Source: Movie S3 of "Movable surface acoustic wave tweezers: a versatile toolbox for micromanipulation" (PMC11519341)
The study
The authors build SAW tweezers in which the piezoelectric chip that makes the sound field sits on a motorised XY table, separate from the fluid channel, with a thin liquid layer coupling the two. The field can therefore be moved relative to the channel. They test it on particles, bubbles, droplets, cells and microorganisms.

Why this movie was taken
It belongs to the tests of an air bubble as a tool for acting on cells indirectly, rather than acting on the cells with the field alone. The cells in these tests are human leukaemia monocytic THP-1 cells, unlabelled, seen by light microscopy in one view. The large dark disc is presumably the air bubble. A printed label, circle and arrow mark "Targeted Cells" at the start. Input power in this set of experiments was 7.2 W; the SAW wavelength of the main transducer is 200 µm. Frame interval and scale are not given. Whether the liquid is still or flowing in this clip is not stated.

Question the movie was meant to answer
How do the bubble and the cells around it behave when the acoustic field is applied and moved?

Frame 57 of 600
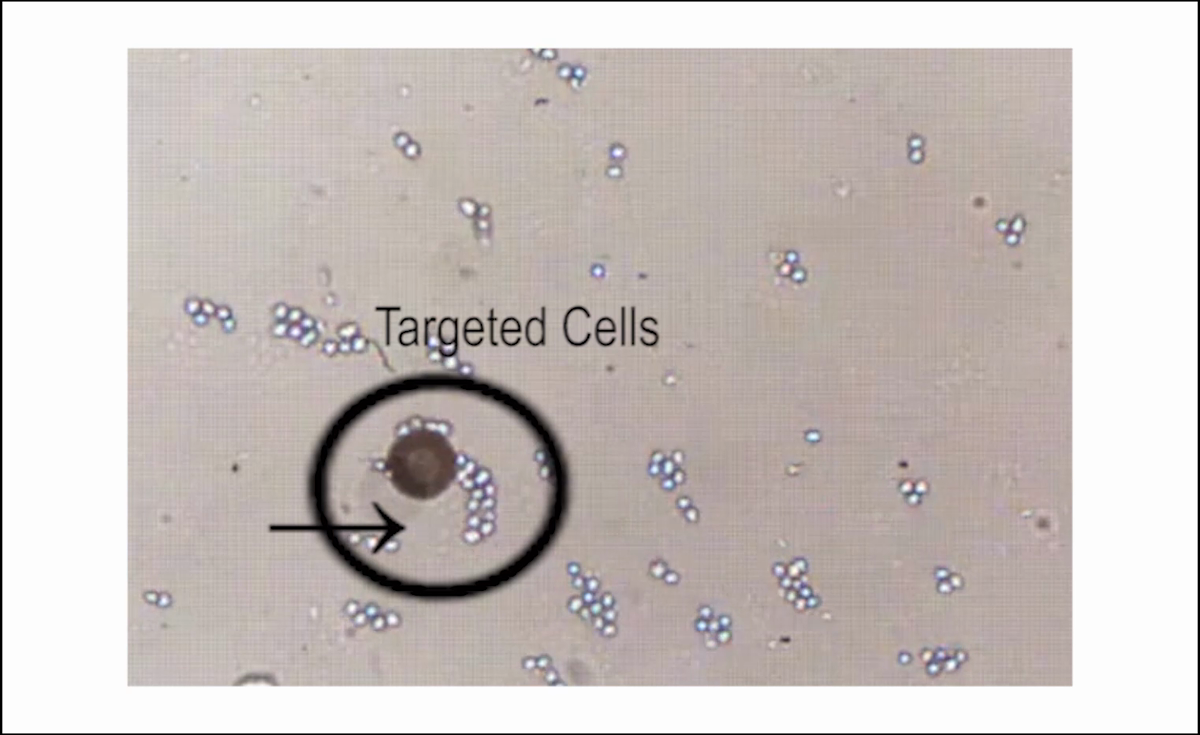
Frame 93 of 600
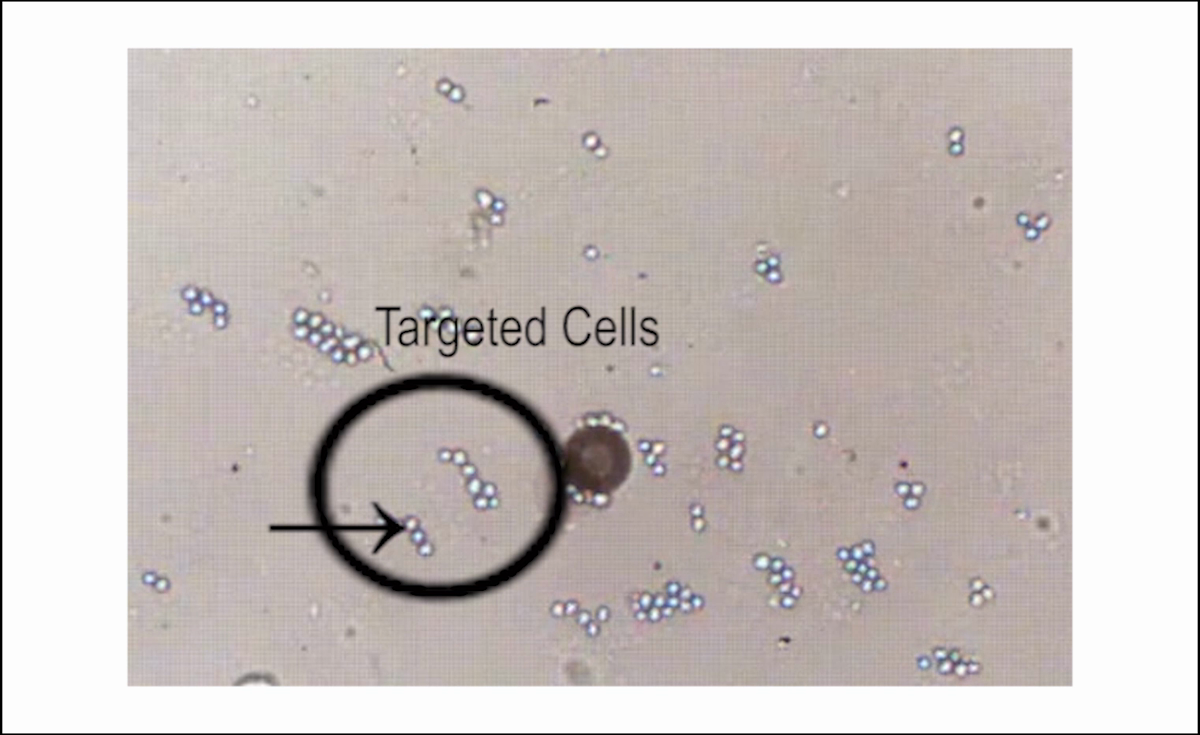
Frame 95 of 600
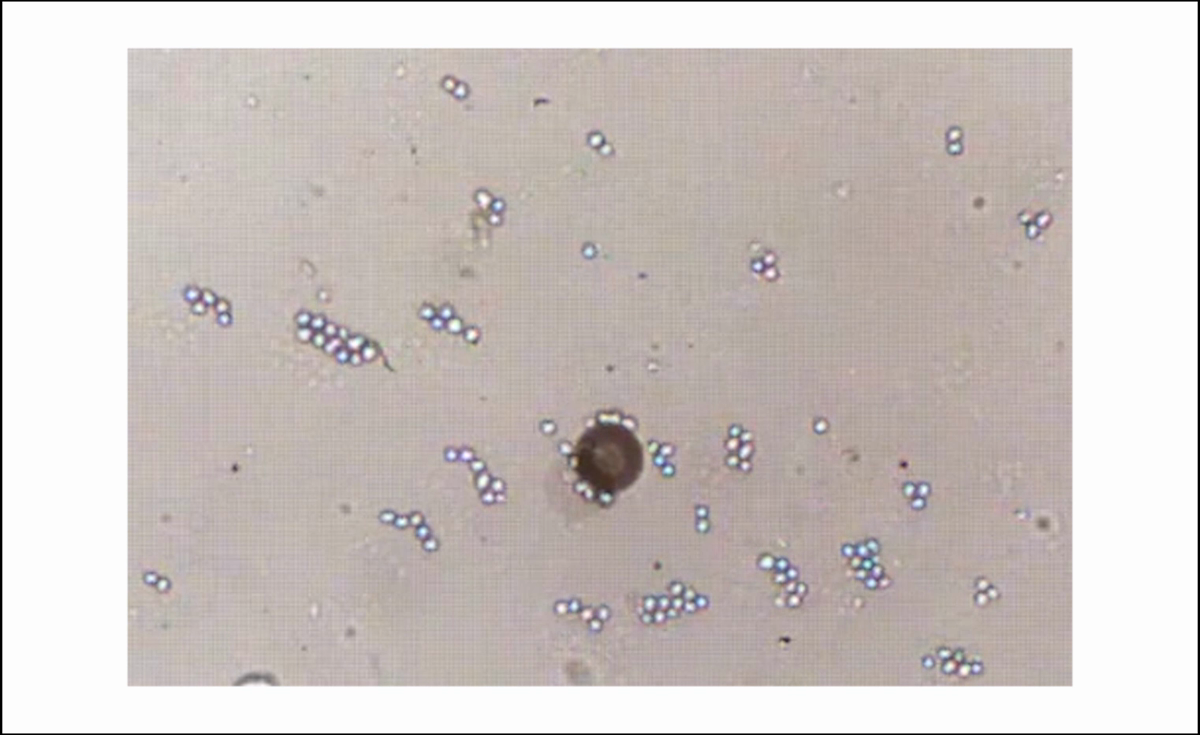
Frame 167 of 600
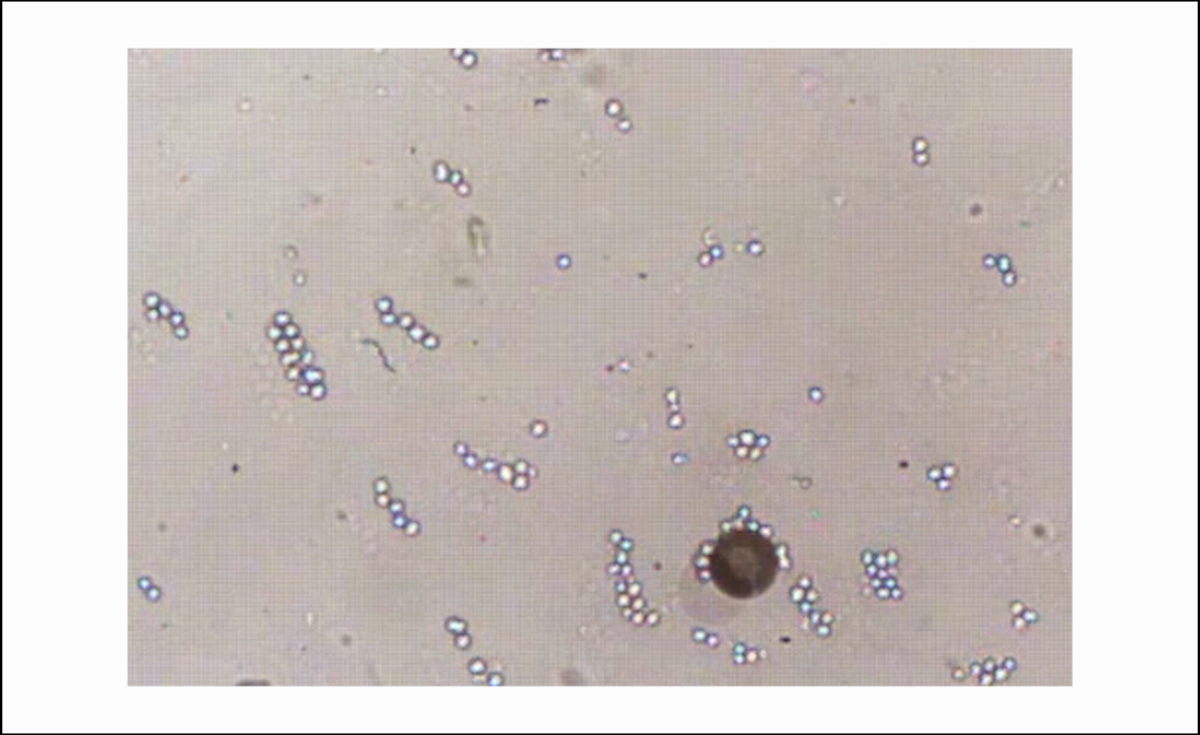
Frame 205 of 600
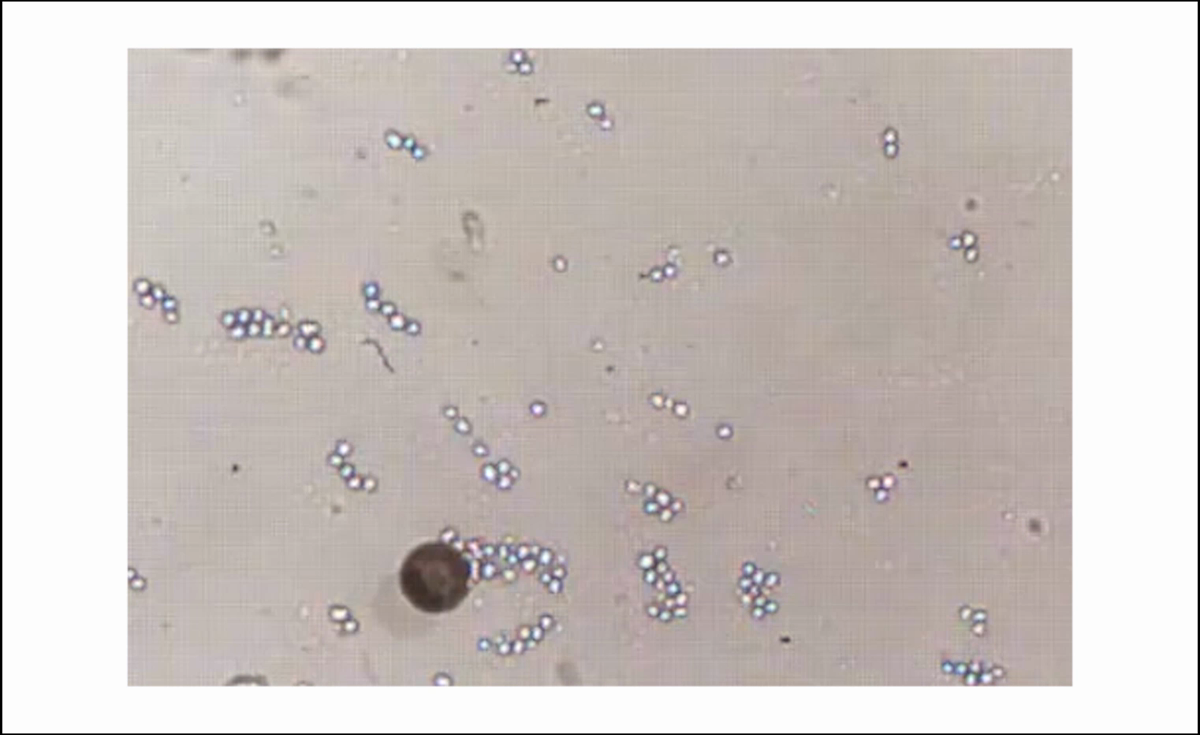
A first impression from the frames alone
Several separate cell chains steepen in the same sense, and the largest swings back when the field moves on. Between 108 and 125 the large left cluster goes from nearly flat to steep, and a four-cell chain nearer the bubble goes from about 20 degrees to over 50 degrees. A second chain and the lower chain also steepen. The large cluster stays steep through the pause and while the bubble moves crosswise (157 to 174), then lies nearly flat again by 190 to 205 after travel along the first axis. The smaller chains do not all swing back. Inference: chain angle may follow the phase of the field along one axis, making chains small compasses for the field. Shear from streaming could also do it.

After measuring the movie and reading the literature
Cell chains swing after sound field moves
After one shift of the sound field and its bubble, most chains of cells left of the bubble slowly swung one way and most on the right swung the other way; this pattern was not shown in later pauses, and the angles did not return when the bubble did.

What could not be tested comes first. The movie has no field-off period, no flow tracers and no record of field phase, so the cause of the turning is inferred. A check that slowing follows every stop came out against that rule.

The turning itself is real. I tracked single cells and fitted each chain's axis. From frame 111 to 143 the large left cluster steepened from 26 to 64 degrees, the far-left chain from 11 to 55 and the lower-left chain from 30 to 61, against noise near 1 degree. The large cluster then fell to 17 degrees by frame 203 while two smaller chains did not swing back.

The shared direction is local. Among clusters of three or more cells, left of the bubble 7 of 9 turned clockwise and 1 anticlockwise; on the right 2 and 6 of 9. This was one event, picked because of the report. Other pauses showed no clear contrast.

The compass idea does badly. With the bubble back at one place, the large cluster stood near 69 degrees at one visit and 5 to 20 at later ones. Fits to field period beat a time-shift null in 1 of 8 tests, barely. The bubble is an imperfect stand-in for phase and the chains drift, so a weak phase effect is still possible.

I favour slow settling into redrawn wells, at about even odds. In this event 14 of 18 clusters slowed, the median turn halving from 13.1 to 6.6 degrees in successive ten-frame steps, and 2 of 4 fitted chains clearly levelled off. But over five other pauses only 45 of 77 slowed (p=0.08). Streaming, at about 30%, fits the continued turning and the opposite senses, and cannot be excluded.

Close to the bubble there is clearer order: 36 of 48 cluster-frames within 170 px lay nearer tangential than radial, beyond a random-point null (p=0.018). These are repeated views of some of the same chains. Farther out, where most of the reported chains lie, no such order was found.

That near-bubble order is already described in the supplement, and Fig. 4e shows clusters reshaped by moving the field. I could not display Fig. S5. The three other movies opened have no comparable chains. What remains new is the timing and sense of turning in one event: a modest case of known acoustic effects. Passive rods with tracers, with and without a bubble, and a logged stage position would separate the causes.

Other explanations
1. Streaming shear, about 30%. For: opposite senses in the event; rotation goes on in steady conditions, e.g. frames 464-486 with the transducer edge still (140-141 px), median 7.3 deg, left clusters 8 clockwise and 0 anticlockwise; no clear slowing in most pauses. Against: 14 of 18 slow in the event; fitted whole-field rotation of cells is only -0.4 deg in 115-140, though this does not exclude local vortices.
2. Compass for field phase, about 10% as stated. Against: bubble back at about (742,563), A is 69-68 deg (frames 153-174), 16-20 (285-294), 5 (332); at about (740,459) A is 30-63, 5-9, 19-26. Periodic fits beat the 95% shift null in 1 of 8 tests (B, R2 0.50 against 0.48); chains do not converge (nematic order 0.81 -> 0.67). For, or limiting: A itself drifted over 80 px, bubble position is an imperfect measure of phase, B's one fit passes, and F and B return to similar angles at some later visits.
3. Bubble passage alone, about 8%. Against: A and F are about 420 and 570 px away in the event.
4. Rigid rotation of camera or transducer, about 1%: opposite signs in the same frames.
5. Cells gained or lost, about 1% for the whole effect: affects C; A, F, B and D use fixed cell identities.

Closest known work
Nearest, opened: PMC11519341 (the source). Same: moved field reshapes clusters; the bubble's field makes tangential cell lines. Left as new: chain angles followed over time, and one event of delayed turning with mostly opposite senses on the two sides.
PMC10784511 (opened, passages): acoustic torque aligns elongated particles; rigid spheroids in a travelling wave, no cell chains or bubble.
PMC7074662 (opened, passages): force between a cell and a bead depends on pair orientation; does not follow chain turning.
PMC5539529 (search result only, not opened): radiation force against streaming in standing waves.

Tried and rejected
First cell detectors picked up borders and rims; a contrast test fixed this; one run gave no output. No field phase could be read from background marks; in late frames blurred marks move differently from the bubble. Tangential torque as predictor of rotation sign: 70 of 110 pooled, but only 1 of 9 windows significant by correlation (464-486, p=0.015), not corrected for nine tests, so not claimed. Slowing after every stop: tested and not supported. Left/right contrast in other pauses: tested and not clear. Seven searches gave few relevant papers, so absence from print is weakly tested.

